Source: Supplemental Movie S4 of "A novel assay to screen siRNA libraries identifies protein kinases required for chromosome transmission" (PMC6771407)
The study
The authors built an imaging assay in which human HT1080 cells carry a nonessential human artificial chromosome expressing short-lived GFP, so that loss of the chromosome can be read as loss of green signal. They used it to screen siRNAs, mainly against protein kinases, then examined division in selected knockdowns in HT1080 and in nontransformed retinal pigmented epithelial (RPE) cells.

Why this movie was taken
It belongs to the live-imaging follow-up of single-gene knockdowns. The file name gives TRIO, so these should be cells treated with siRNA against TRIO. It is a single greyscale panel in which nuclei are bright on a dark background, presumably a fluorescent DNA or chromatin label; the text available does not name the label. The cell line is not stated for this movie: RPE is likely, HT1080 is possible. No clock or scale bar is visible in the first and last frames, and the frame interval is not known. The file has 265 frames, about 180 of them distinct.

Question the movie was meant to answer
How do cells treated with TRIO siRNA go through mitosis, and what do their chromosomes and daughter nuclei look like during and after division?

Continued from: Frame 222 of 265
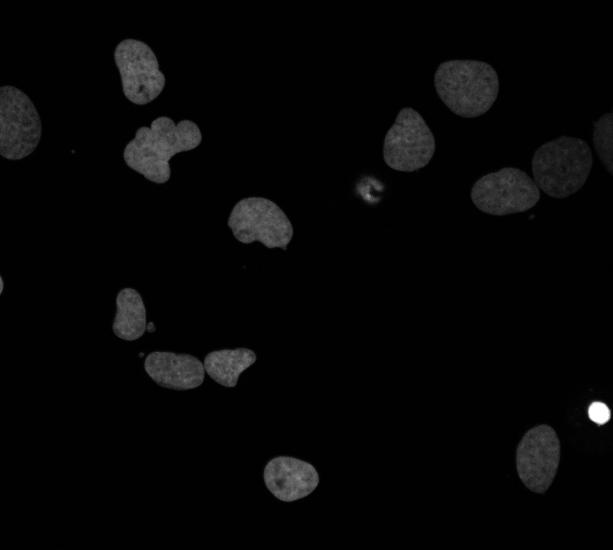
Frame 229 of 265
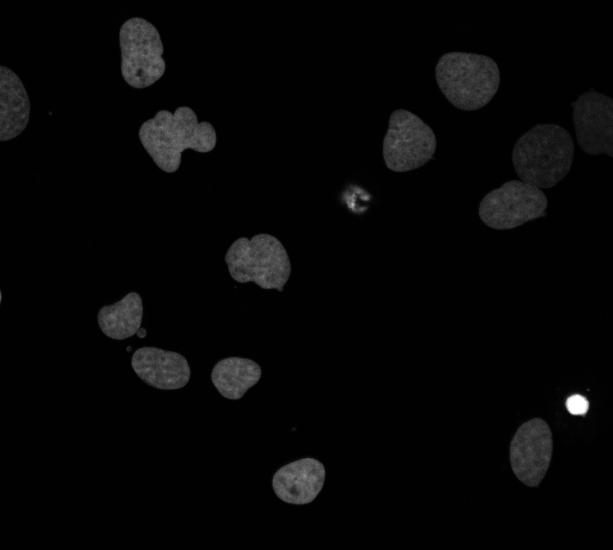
No cell enters mitosis here; the system is in interphase, and its nuclei are being reshaped. In the central nucleus, apparently the fourth cell's irregular daughter, a new cleft appears and deepens over the last two steps, opposite the older notch. A cleft preceded prophase in the third cell, but here the chromatin stays finely grained, so cytoskeletal indentation, perhaps by microtubules or actin, is likelier. Its corner point and faint separate speck persist.

The fifth cell's angular daughter parts from its interphase neighbour and quickly fills its concave side, becoming a rounded triangle. Lost contact and continued G1 expansion could both contribute. Its sister bends and broadens, while the round companion keeps pace at its edge, further supporting a micronucleus that has not been reincorporated.

The dying cell's former neighbour broadens its taper further, consistent with slow relaxation. The clumped dying nucleus dims and brightens again, mostly through focus. The second bright ball stays compact and never forms a plate, strengthening pyknosis.

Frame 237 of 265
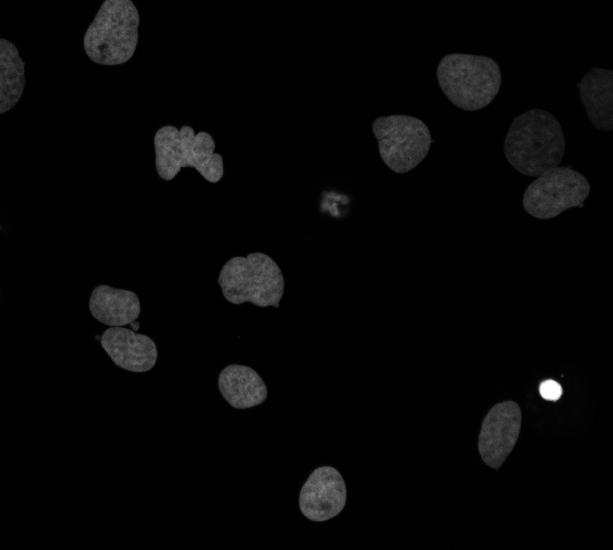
The cells remain in interphase, and the fifth cell's daughters continue rounding out in G1. The angular daughter briefly pushes out a small side knob, then becomes a smooth oval. Its sister fills its concavity and meets a neighbouring nucleus. The small round companion stays at their junction and looks less regular by the end, perhaps squeezed or overlapped. It remains outside both nuclei, as expected of a micronucleus.

The central nucleus's new cleft becomes shallower without chromatin condensation, supporting cytoskeletal indentation over prophase. The multilobed nucleus swings one lobe downward and opens an arch beneath its centre, but stays in one piece.

The dying cell's former neighbour regains a knob, which broadens into a creased shoulder with no corpse touching it. This weakens my slow-relaxation reading; active forces are probably still shaping it.

The featureless pyknotic ball travels with a nearby interphase nucleus, possibly because it is attached to or engulfed by that cell. The clumped dying nucleus does not visibly progress.

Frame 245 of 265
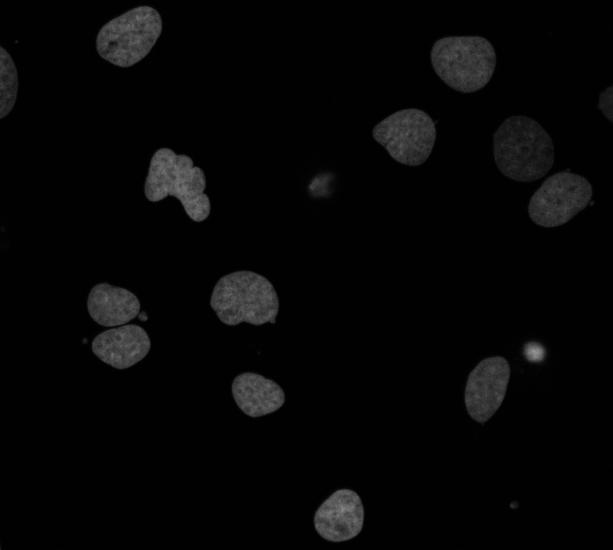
The cells stay in interphase, with no nucleus condensing its chromatin, and cytoskeletal forces keep reshaping their pliable nuclei. The central nucleus's new cleft fills until that side is a smooth dome, while its older notch and corner point remain. Such reversal without condensation further supports transient indentation over prophase. The multilobed nucleus extends one lobe further and stays in one piece. The dying cell's former neighbour draws its creased shoulder into a pointed taper without corpse contact, again favouring active forces.

The fifth cell's companion body becomes round and distinct again as the two nuclei at its junction shift, so its irregularity was probably squeezing or overlap, not micronuclear breakdown. It stays outside both nuclei. The angular daughter loses its smooth oval form and becomes a rounded triangle, so its rounding was not a one-way G1 change.

The pyknotic ball keeps pace with its interphase neighbour, supporting attachment or engulfment. Both dying nuclei brighten and dim between frames, which suggests focus rather than DNA loss.

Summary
These human cells, probably RPE, replicate and condense their DNA, align it on a spindle, part the sisters when the checkpoint is satisfied, then rebuild two nuclei. Only chromatin is labelled, so spindle, checkpoint and cortex are inferred. The frame interval is unknown. At frame 66 every visible cell is in interphase. Five then divide: the first loses its nuclear outline at about 70 and has separated by 85; the second goes from 109 to anaphase at 126, with a chromatin bridge at 127–130; the third from 145 to 155; the fourth from 169 to 177; the fifth from 189 to 202, leaving a clump behind. All five rebuild two decondensing nuclei, and daughters moving apart support cytokinesis. No other cell enters mitosis up to 245, while migrating cells keep reshaping their nuclei; another condenses its chromosomes at 263–265. One cell abruptly retracts at 82, condenses its chromatin from 83 and apparently dies, and a second pyknotic body enters at about 220.

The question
Partly answered. Cells treated with TRIO siRNA enter mitosis, form plates, separate sisters and make paired daughter nuclei, with no arrest or binucleation among five divisions. They may be slow: outline loss to sister separation takes 8–17 frames here, against 5–6 in three divisions followed in the movie labelled NC, presumably the negative control. Nuclei migrate about as far per frame in both, but neither interval is known. Segregation is often imperfect: the second cell forms a bridge, the third may leave a fragment that becomes a micronucleus (155–172), and the fifth leaves a clump at 202–203 that probably becomes the micronucleus seen from 214 to 245. The fourth has about one chromosome's worth of chromatin off its plate (171–172) and later a very faint speck beside one daughter (184 onward); the first shows a scrap between its daughters (94–95) and facing points (103–110). Four NC divisions showed no obvious bridge, laggard or micronucleus. Focus loss hid parts of several anaphases. With so few cells and no knockdown measurement, these differences suggest but do not establish an effect of TRIO loss.

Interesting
First, a multilobed nucleus, cut by the field's edge from about 57 and in full view from 147, bends repeatedly without splitting. Its label starts about 1.4 times brighter than a neighbour's and fades almost to that level by 100, much as the fourth cell's daughter fades between 188 and 243. It therefore probably left mitosis just before it appeared, perhaps after faulty segregation; a weak lamina or unusual cytoskeletal load could also shape it. I am sure of the shape, moderately confident of the recent division, not of its cause. Lamin staining, chromosome counting and rescue with siRNA-resistant TRIO would help.

Second, the fifth cell showed no obvious stray chromosome before lagging at 202–203. Merotelic attachment, which can escape the checkpoint, is plausible; confidence is moderate for a laggard, low for its cause. Kinetochore and microtubule labels would test this; following the companion with lamin B1, cGAS and γH2AX would show whether it ruptures or accumulates damage.

Third, a dying nucleus stays condensed for over 100 frames and repeatedly touches a neighbour whose nucleus tapers (178). Adhesion or engulfment may pull on it, but the deformation continues without contact, so confidence is low. Membrane, actin, annexin V and caspase reporters would distinguish these possibilities.

